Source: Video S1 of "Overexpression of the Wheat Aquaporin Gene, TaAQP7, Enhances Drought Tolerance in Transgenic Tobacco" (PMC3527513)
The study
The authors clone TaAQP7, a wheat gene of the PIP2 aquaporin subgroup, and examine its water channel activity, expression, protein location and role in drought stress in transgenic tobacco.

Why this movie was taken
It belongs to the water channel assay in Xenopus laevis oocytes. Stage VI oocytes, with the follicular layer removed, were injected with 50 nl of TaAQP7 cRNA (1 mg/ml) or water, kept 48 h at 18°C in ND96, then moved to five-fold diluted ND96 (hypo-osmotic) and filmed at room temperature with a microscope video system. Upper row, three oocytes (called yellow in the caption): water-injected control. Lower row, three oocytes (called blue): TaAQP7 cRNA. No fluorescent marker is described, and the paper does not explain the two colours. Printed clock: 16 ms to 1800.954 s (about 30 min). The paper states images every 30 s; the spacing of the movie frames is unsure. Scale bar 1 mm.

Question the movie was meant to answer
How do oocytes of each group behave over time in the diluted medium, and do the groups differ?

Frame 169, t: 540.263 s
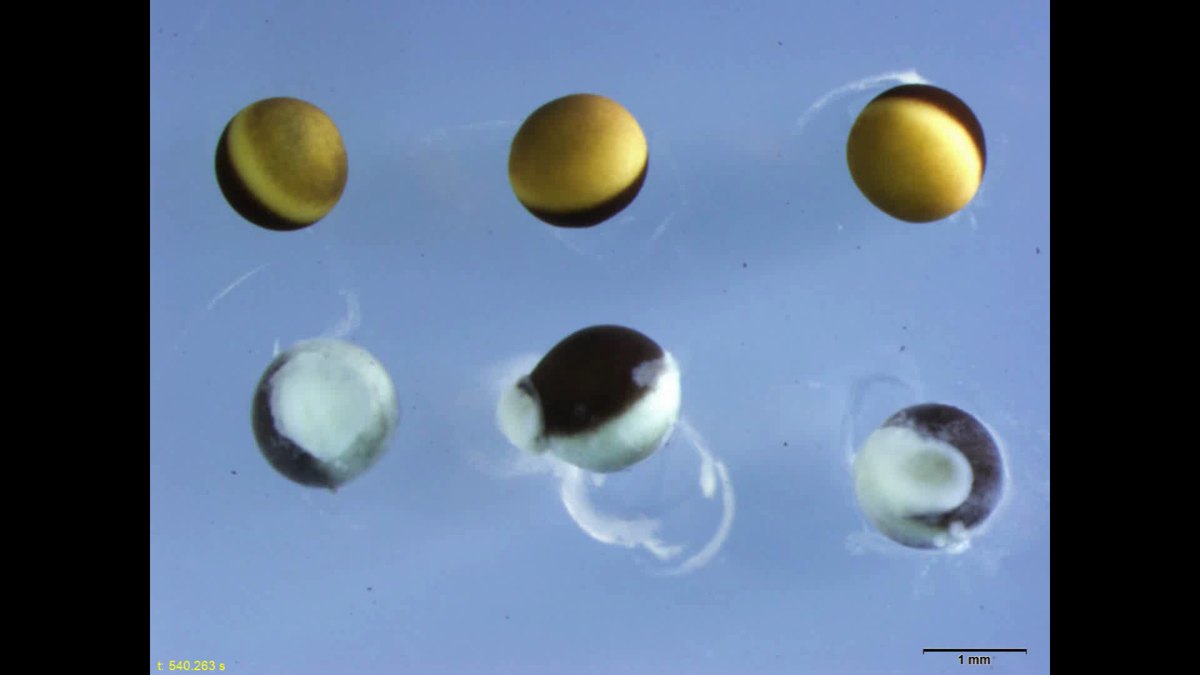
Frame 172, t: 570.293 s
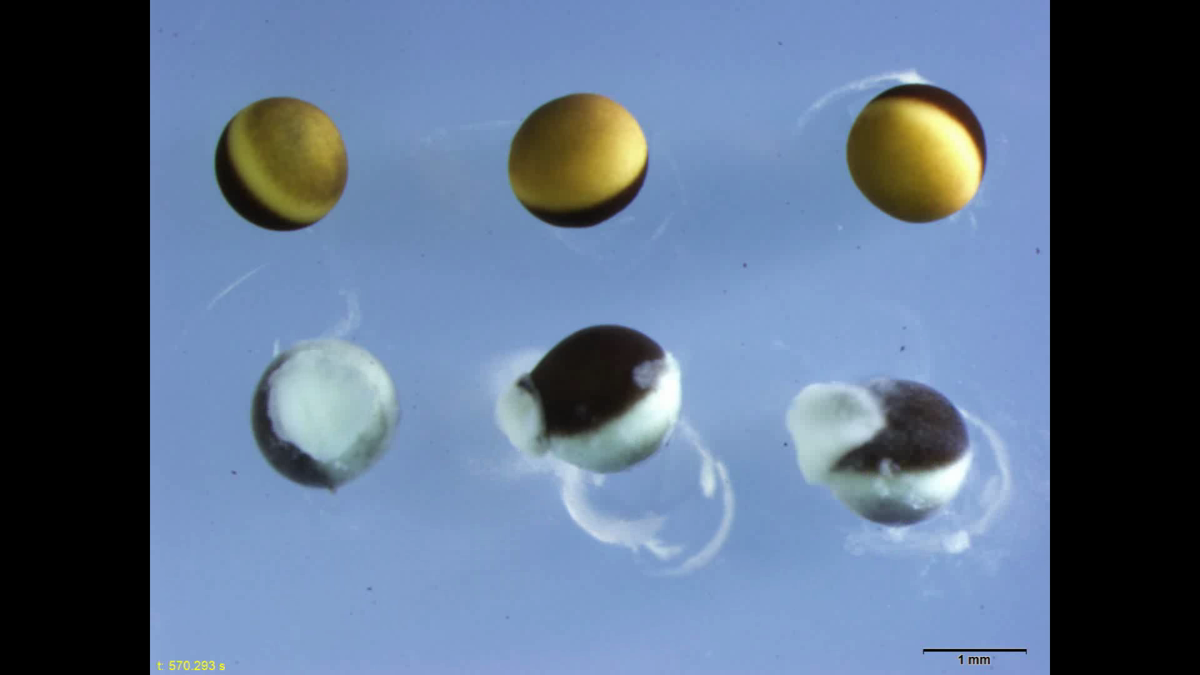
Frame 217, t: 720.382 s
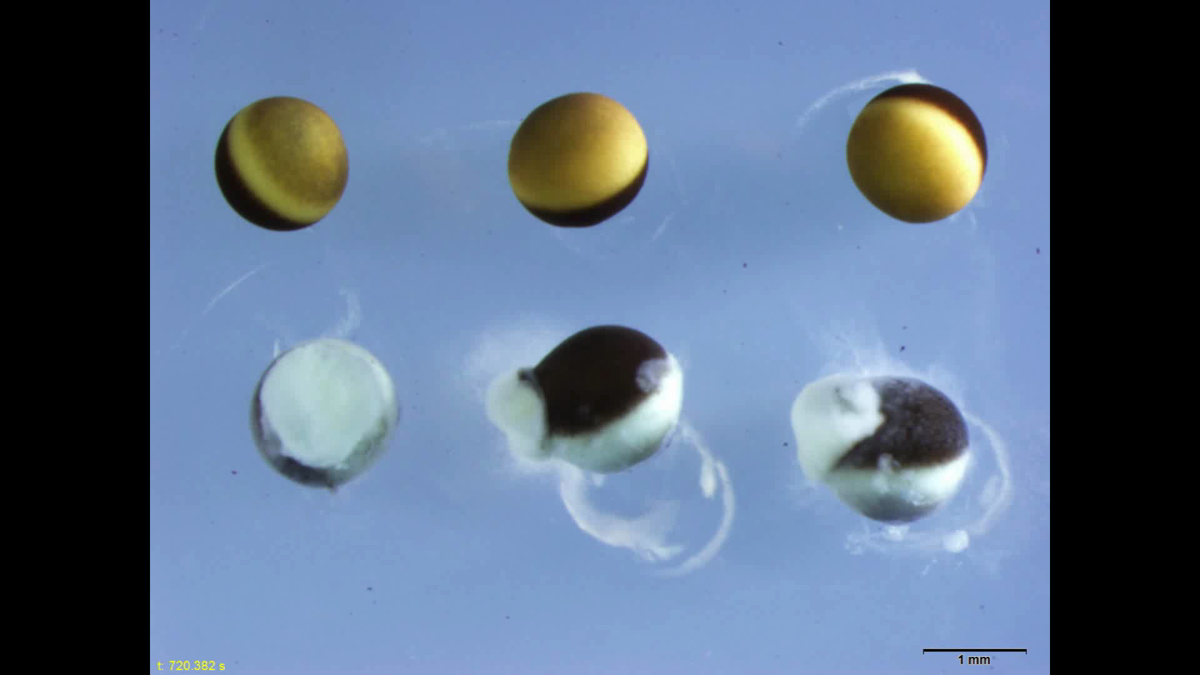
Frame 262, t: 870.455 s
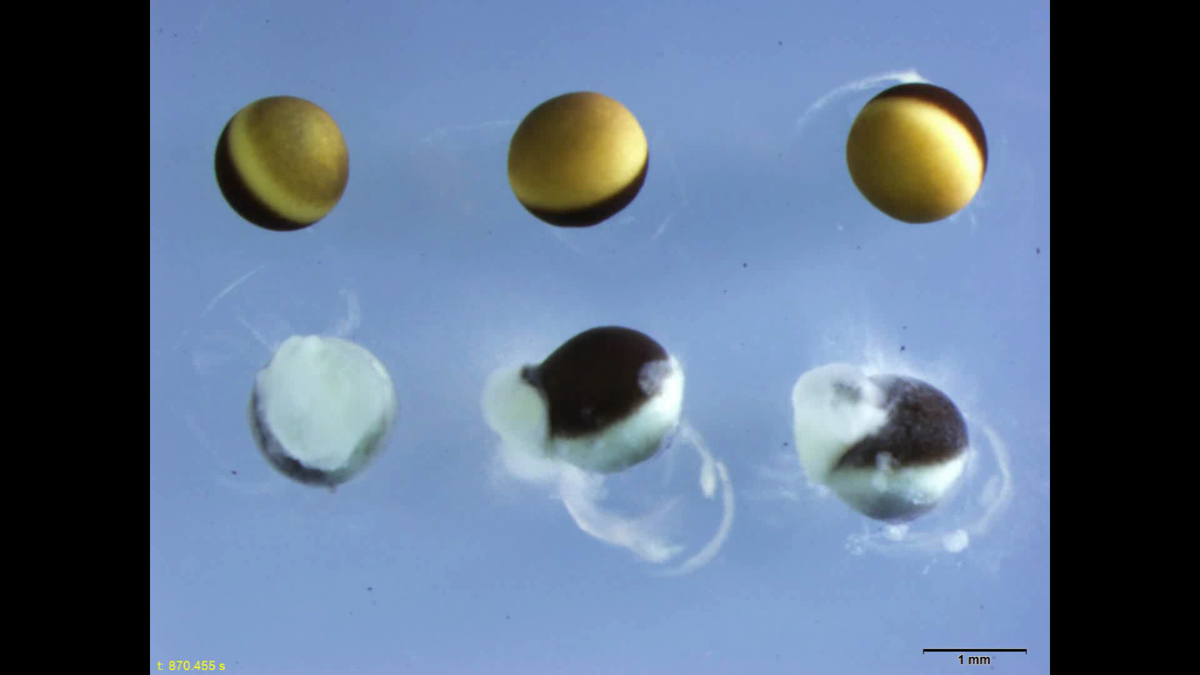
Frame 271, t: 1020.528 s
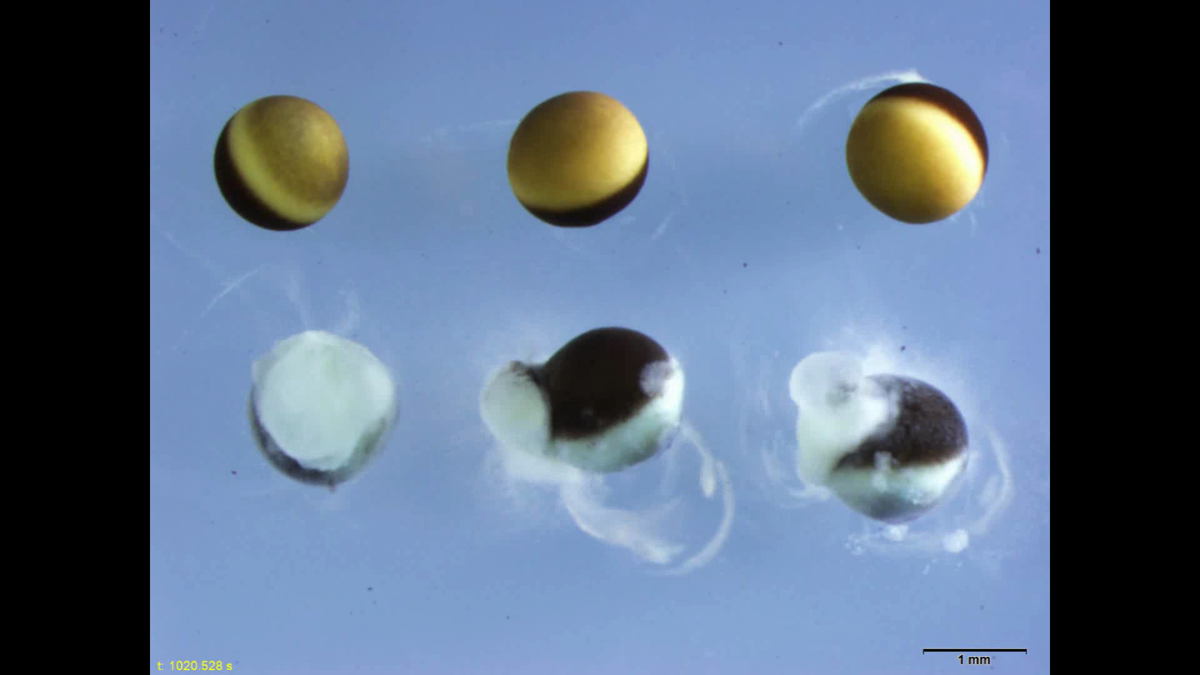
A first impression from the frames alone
A translucent, sharply bounded sphere emerges and persists for over ten minutes. Frames: a grey patch sits in the outflow from about 460-540 s, a rounded lobe is present at 1020 s, and by 1170 s a clear sphere about 0.7 mm wide rests against the breach. It becomes mottled, bears dark flecks by 1320 s, and keeps its boundary to the end. Knowledge: the germinal vesicle lies in the animal half and looks clear beside yolk. Inference: it may be an expelled nucleus swollen in dilute medium, or a large membrane bleb carrying cortical pigment. No such sphere is obvious from the other two ruptured cells. The 150 s gaps hide its emergence.

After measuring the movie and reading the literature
Clear ball pushes out of a burst egg cell
In one of three burst frog egg cells making a wheat water channel, a clear, sharp-edged ball about 0.7 mm wide came out of the tear and lasted to the end of the film; it may be the cell's giant nucleus swollen with water, but no test here shows that, and a balloon of cell surface is almost as likely.

What the ball is cannot be tested in this movie: there is no nuclear or membrane label, no enucleated cell and no continuous filming. What follows separates sight from inference.

Seen: three frog oocytes making the wheat water channel swell, burst and spill yolk, while three of three water-injected cells stay whole. From one of the three burst cells a clear, sharply bounded ball emerges. By 1170 s it stands free of yolk, bluish with a bright rim, and it is still there at the end, over ten minutes later. It is about 0.73 mm wide at 1170 s, perhaps 0.65 mm at 1320 s, and again 0.73 mm near the end; the dip is within fit error. Brown flecks and a mottled wall appear between 1170 and 1320 s. Most images there are 150 s apart, so its release is missed.

Three results went against the first reading. The grey patch starts at 360 s, and its link to the ball is unproven: the cell rolls at 570 s, and a dark area at the breach fades, then darkens again while the ball is outside. The patch's final size is 0.36-0.49 mm depending on the threshold, so its match to a 0.40 mm nucleus is loose. And the other two burst cells are not free of such bodies: the left has a clear blunt lobe, the middle a brown-flecked dome that becomes a clear-centred ring. The patch itself is deeper in the right cell than in the left.

Inferred: I lean to the oocyte nucleus, at about 48%. The tear lies over the dark animal half, where the nucleus sits, and the ball is single and yolk-free. But it holds about six times the volume of a normal nucleus, and I found no open paper showing such swelling. A balloon of membrane and cortex, about 40%, better explains the brown flecks and the neighbours' lobes. Bubbles and image faults fit poorly.

The source paper uses the movie as a swelling test. Its Figure 1 stops at 300 s, before this cell's outflow, and the passages read mention neither bursting nor the ball. Bursting of water-channel oocytes is already in print, and hand-isolated nuclei are handled in saline. What is left is one unexplained clear ball in one cell, of modest interest. A nuclear marker, faster imaging and enucleated cells as control would settle it.

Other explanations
1. Membrane or cortex bleb (outflow re-skinned, ballooned by water, clearing as yolk settles): about 40%. For: brown flecks on this sphere and the middle cell's dome; clear lobes of similar curvature in the left cell; a possible leak and regrowth, within fit error. Against: single yolk-free body with a clean round outline. Untested: no membrane label.
2. Vitelline envelope or other coat lifted as a balloon: about 8%. For: loose clear loops lie beside the lower cells before or during rupture. Against: the sphere arises within the outflow.
3. Gas bubble, oil drop or stray object: about 3%. Against: it grows from the lobe and becomes mottled.
4. Imaging artefact: about 1%. Frames are repeated and compressed, but the sphere is present at five clock times and the control cells look normal.

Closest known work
Nearest: PMC5936062 (passages opened): hAQP1 bullfrog oocytes in hypotonic ND96 swell and 'explode' within about 5 min while water-injected ones do not. Same: bursting of water-channel oocytes. Differs: no expelled sphere or nucleus in the passages read; its figure was not seen. What is left as new: one clear sphere coming out of one burst cell and lasting over ten minutes.
PMC2877800 (passages opened): Xenopus oocyte 1.2 mm, nucleus 400 um, reached through the animal pole. Same: size and place of the candidate. Differs: no rupture or swelling.
PMC4920187 (passages opened): nuclei removed by hand from stage V-VI oocytes into OR2. Same: a free nucleus can be handled in saline. Differs: not osmotic, not dilute.
PMC10744300, PMC2048824 (passages opened): isolated frog oocyte nuclei or envelope; no swelling measured in the passages read.
Ten searches found no report of osmotic expulsion of the nucleus from an aquaporin oocyte. From memory only, untested: older work on swelling of isolated amphibian oocyte nuclei and on nuclei emerging through a pricked animal pole.

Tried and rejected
Following the grey patch into the sphere: broken by the 570 s roll, and the breach re-darkens with the sphere outside. Exact match of patch to nucleus size: rejected, it depends on the threshold. First circle fits at 1020 s (poor) and 720 s (diverged) dropped; 1020 s refitted. Middle-cell fit too ill-defined. Patch comparison in a check part B had misplaced boxes; redone in a check. Burst-and-reseal at 1320 s: not claimed, intervals overlap. Uniqueness among the three burst cells: only partly true.

